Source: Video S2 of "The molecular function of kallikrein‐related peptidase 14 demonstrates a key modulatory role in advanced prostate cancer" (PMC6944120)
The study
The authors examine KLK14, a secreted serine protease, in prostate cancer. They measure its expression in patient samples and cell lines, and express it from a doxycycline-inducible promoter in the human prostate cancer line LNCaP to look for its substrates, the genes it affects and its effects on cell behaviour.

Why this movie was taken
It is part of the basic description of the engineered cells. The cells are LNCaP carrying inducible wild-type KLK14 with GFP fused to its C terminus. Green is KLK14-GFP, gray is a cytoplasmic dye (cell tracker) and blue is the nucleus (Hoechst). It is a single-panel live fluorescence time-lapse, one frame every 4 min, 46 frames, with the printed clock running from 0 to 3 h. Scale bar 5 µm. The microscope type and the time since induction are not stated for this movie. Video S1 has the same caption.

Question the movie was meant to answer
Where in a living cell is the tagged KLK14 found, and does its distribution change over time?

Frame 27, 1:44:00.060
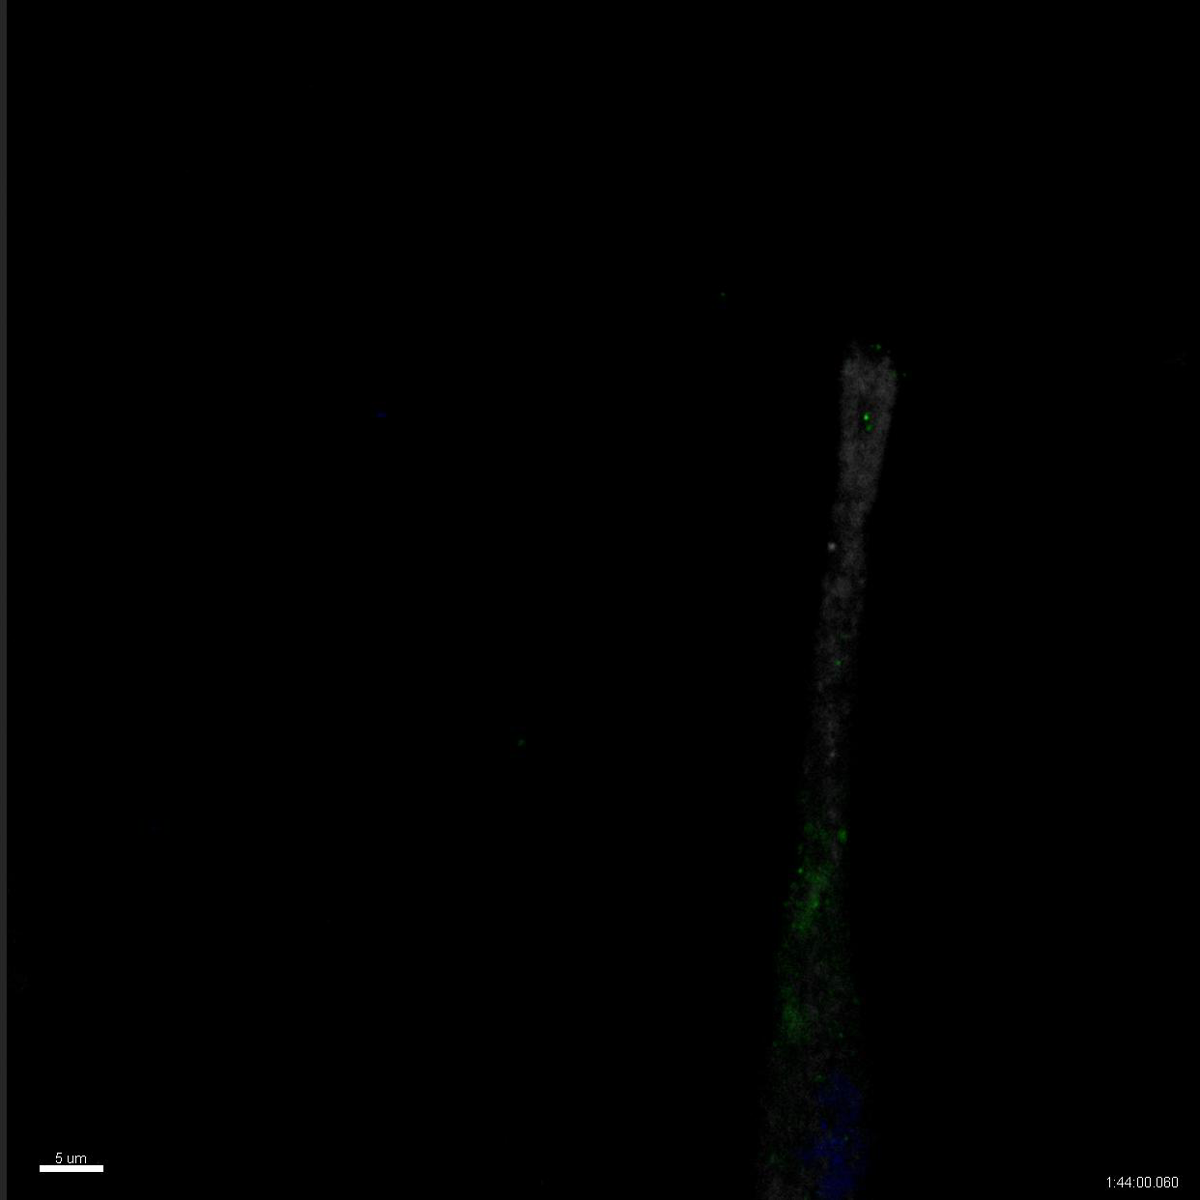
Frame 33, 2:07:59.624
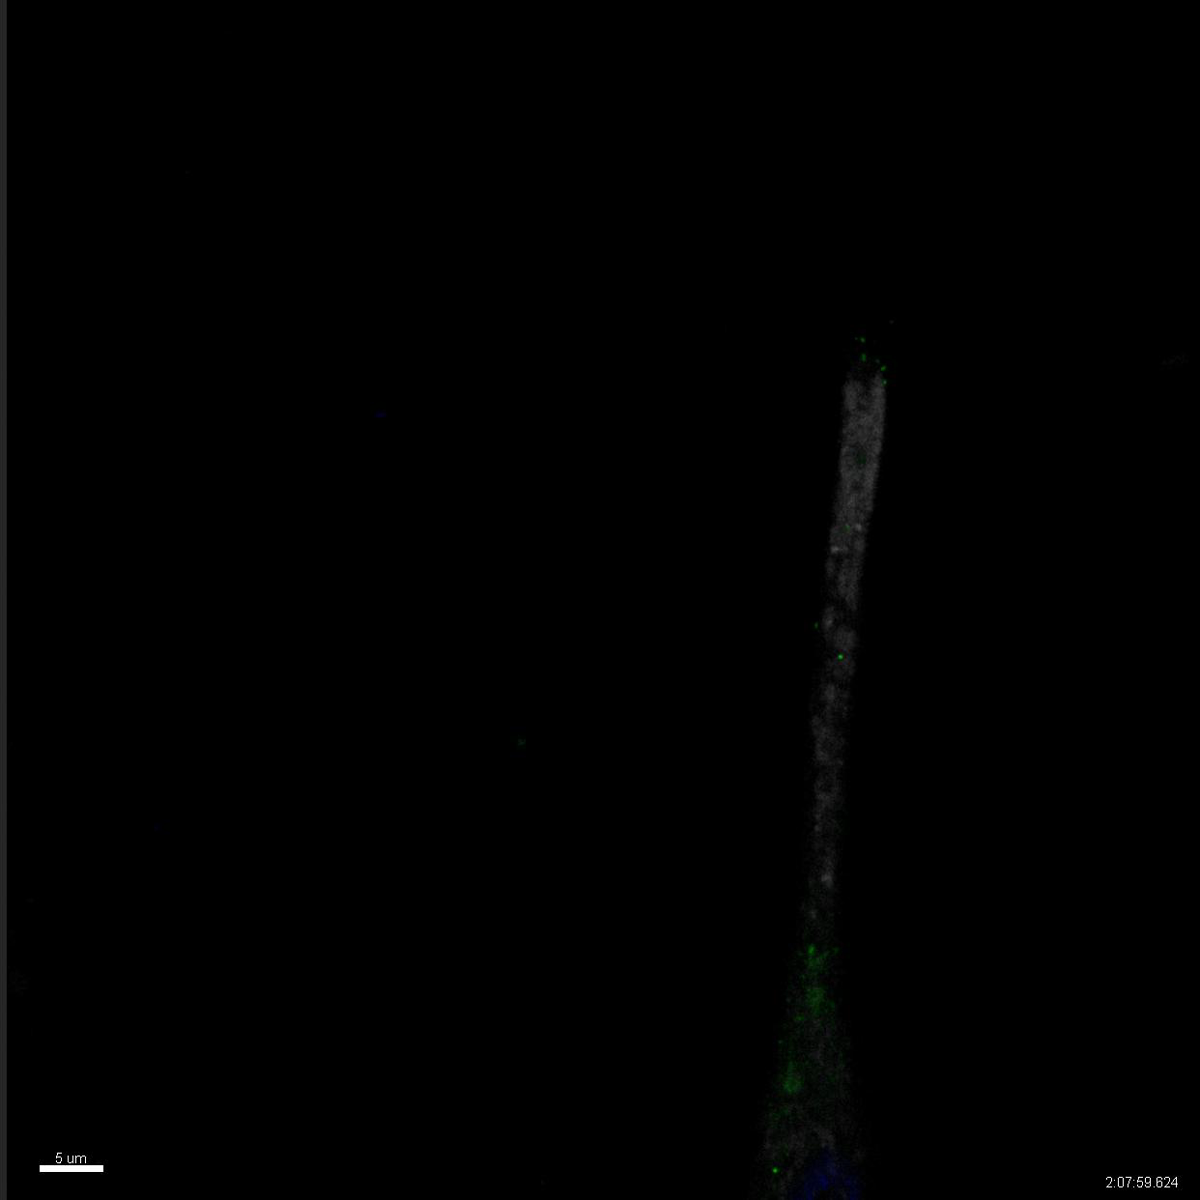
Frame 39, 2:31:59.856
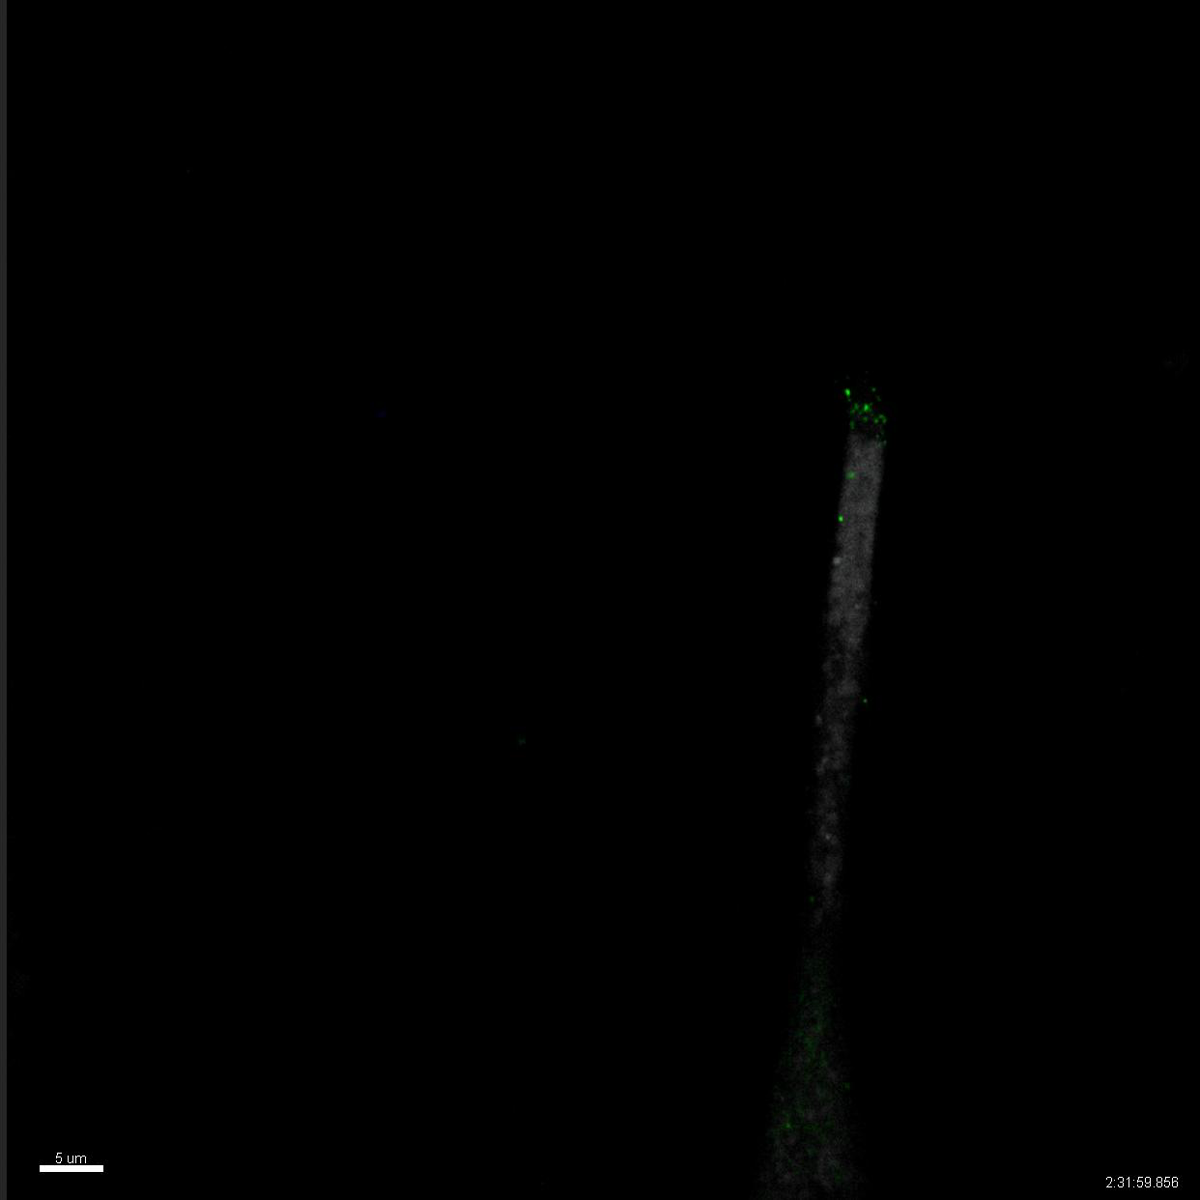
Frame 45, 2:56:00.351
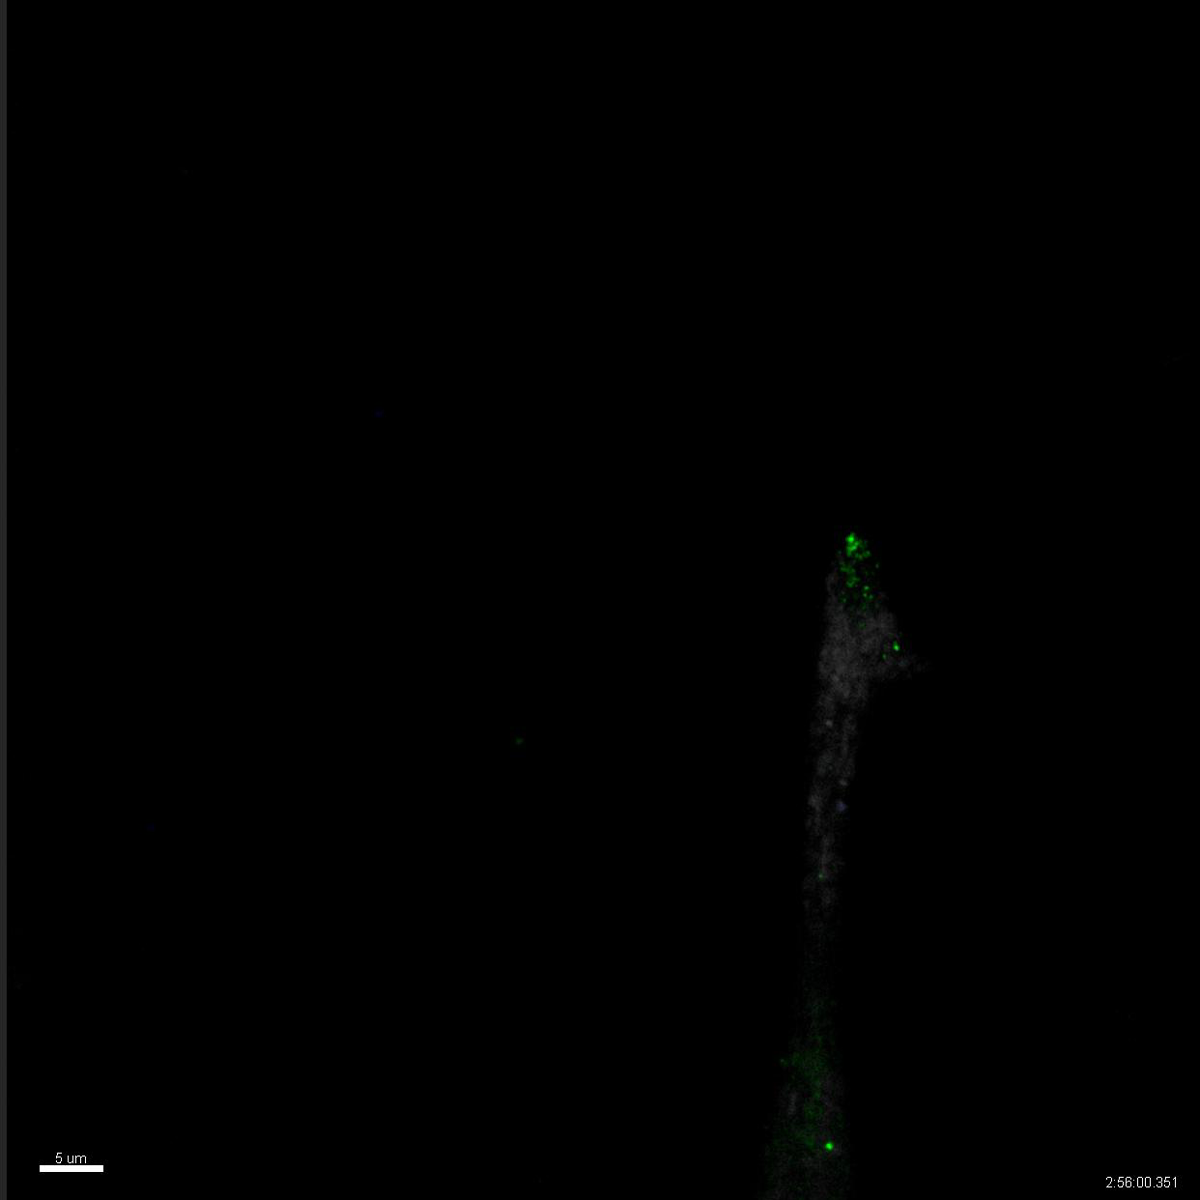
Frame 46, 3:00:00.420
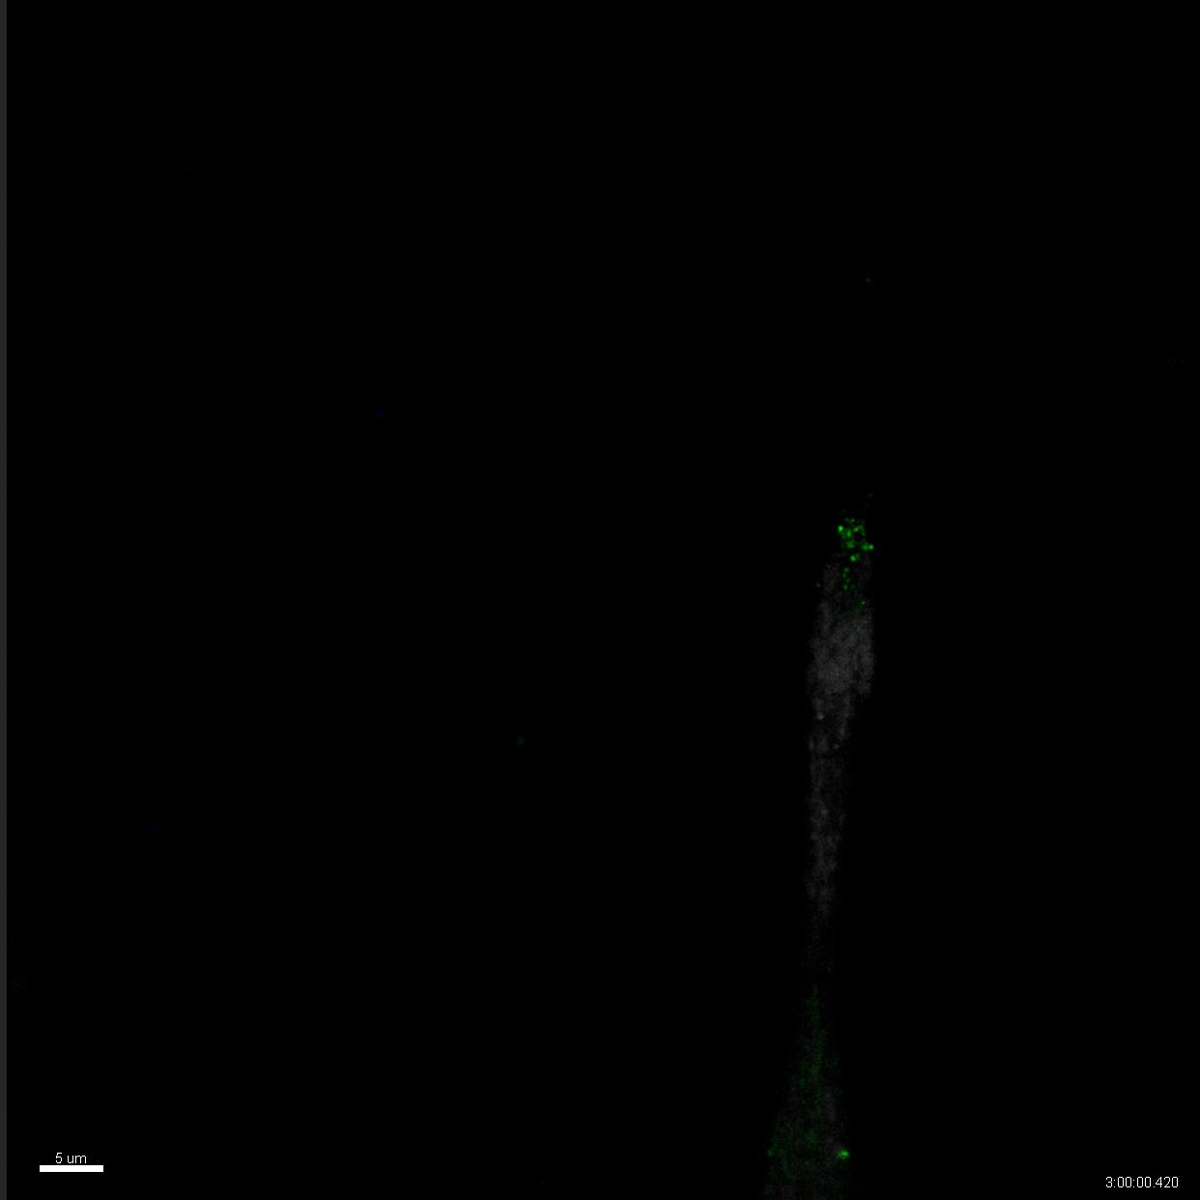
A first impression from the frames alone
KLK14-GFP carriers pack a dye-poor cap with a sharp border to the dye-filled cytoplasm, and the border loosens when the tip turns round. Seen: during the second retraction the puncta sit in a compact zone a few micrometres long beyond a blunt dye edge. Around 2:44-2:52 almost no puncta lie in the bright dye just behind it. The zone travels with the tip. At 2:56-3:00, as the tip moves outward, the puncta overlap the dye and trail back into it. Inference: the tip may hold a distinct carrier-rich domain that excludes bulk cytoplasm, such as a thin actin-dense lamella, a docking zone, or a bundle of retraction fibres with vesicle-bearing swellings. The background offers only 'where is KLK14', so a dedicated tip compartment for a secreted protease would be new. A thin edge holding too little dye to detect is the simplest alternative.

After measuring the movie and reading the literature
Protease-carrying dots fill a dye-poor cell tip
In the one filmed prostate cancer cell, dots of a tagged secreted protease gather in the outermost 3-6 µm of a retracting process, where a cytoplasm dye is very weak; the likely (untested) reason is that this is the thin, actin-rich edge in which the source paper already shows such dots.

This is one cell with one long process that withdraws for most of three hours and reverses once. No actin, membrane, surface or control-cargo test exists for it, so mechanism is untested.

What is seen: late in the movie KLK14-GFP dots sit in a compact zone beyond the edge of the dye-filled cytoplasm. Over frames 36-46 there were 122 detections beyond the edge, 28 in the next 5 µm and 6 in the following 5 µm; density was at least twice as high in the cap in 11 of 11 frames. Dots added digitally onto the dye were recovered (86 of 94), so dye does not hide them.

The cap is poor in dye: 4-30% of the dye region through frame 43, 20-47% in frames 44-46. Compression does not explain this: simulated caps over full dye read 1.08-1.56, the real ones 0.11-0.32. Some signal remains, so the cap is not shown to be free of cytoplasm. It travels with the tip. Cap length does not significantly follow speed (rho 0.33, p = 0.27), though a small delay effect is possible.

Against the reader: the zone builds up from frame 32, and a looser tip cluster is present in frames 1-16 (113 beyond the edge, 84 behind). Edge sharpness depends partly on method. On reversal the outermost dots move out about 3 µm, the main dye edge stays, and the cap lengthens from 3.2 to 6.5 µm. The dye border was already broadening at frame 44. Dots rarely enter bright dye: in frames 45-46, 27 of 35 have surroundings below a quarter of the dye level, and 2 above half.

The likeliest reading, inferred, is a thin actin-rich edge. The source paper's fixed cells show the same dots clustered in an actin-bright tip of similar size (Fig. 2E; Fig. S2C), and its text places KLK14 in lamellipodia and filopodia. A tip location for this protease is therefore not new. Lysosomes within cortical actin at protrusion tips and carriers at adhesion hotspots are known elsewhere.

Retraction fibres with migrasome-like carriers are the main rival: they fit the line of dots left at frame 18, but not a cap that moves in and then out with the tip. Active exclusion of cytoplasm and swept-up surface protein remain open.

What is left as new is small: the weak dye, the border, and their behaviour over one retraction and one reversal. An actin and membrane marker in z-stacks, with surface anti-GFP staining, would decide it.

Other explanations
1. Retraction fibres or migrasome-like swellings (0.17). For: puncta lie where the process has just withdrawn; a few isolated ones lie farther out; at f18 a line of puncta trails along the abandoned path; secretory carriers go to migrasomes at the rear of L929 cells (PMC11291916). Against: the cap moves with the tip for about 200 px, then outward with it; dots are much smaller than 2 µm migrasomes.
2. A docking domain that actively excludes cytoplasm (0.08). For: low dye and few puncta behind; puncta stay in dye-poor surroundings on reversal, 27 of 35. Against: nothing here separates it from a thin edge.
3. Secreted KLK14-GFP stuck on the surface and swept up (0.07). For: it is secreted (Fig. S2B) and cap puncta rise from 4 (f32) to 14 (f41, f44) during retraction. Against: puncta sit within actin-rich tips in fixed cells, but projections cannot prove they are inside. Surface staining absent.
4. Artefact (0.03). Fixed offset: the cap points left in f1-16 and up later. Delay: cap length does not follow retraction speed significantly (rho 0.33, p = 0.27, 13 frames; the sign is positive, so a small contribution is not excluded, most at f41-43, where speed is 2.8-4.1 µm per frame) and the cap persists when the tip reverses. Masking and compression: rejected by controls. An earlier ring control around in-dye puncta was variable (32 puncta, median 0.85, 10th percentile 0.17), so exact dye fractions are uncertain.

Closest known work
Nearest: PMC6944120 (source, passages and figures opened): same cells and protein, puncta in actin-rich tips. Left as new: only the low cytoplasm dye there, the border, and behaviour over one retraction and reversal.
PMC3483219 (passages opened): loss of rabip4' or AP-3 clusters lysosomes at protrusion tips, the outermost beyond microtubules within cortical actin; similar layout, different organelle, cells and cause.
PMC6605799 (passages opened): carriers of several cargos go to exocytosis hotspots by focal adhesions; a general reason for peripheral gathering, no dye-poor cap.
PMC11291916 (passages opened): carriers polarise to the rear and enter migrasomes by myosin-5a in migrating L929; differs in fibre swellings rather than a travelling cap.
PMC4718621 (abstract only): outward lysosome movement and cathepsin B secretion in prostate cancer invasion; related protease delivery only.

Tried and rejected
Rejected: constant channel shift; masking of green by dye (86 of 94 recovered); compression as cause of low dye. Delay as the main cause is unlikely, not fully excluded (rho 0.33, p = 0.27). The first edge finder failed at f17 and gave wider edges, so late frames were remeasured on the vertical axis. Red-channel dye near puncta is disturbed by compression, so luma was used. The reader's 'puncta overlap the dye' on reversal was not upheld as worded. Punctum count in the cap is uneven (14, 6, 10 in f41-43), probably from merging of close dots at f42, since total cap green did not fall. Not done: tracking of single puncta (4-min spacing). Two searches for KLK14 or kallikrein in vesicles or protrusions gave nothing closer.

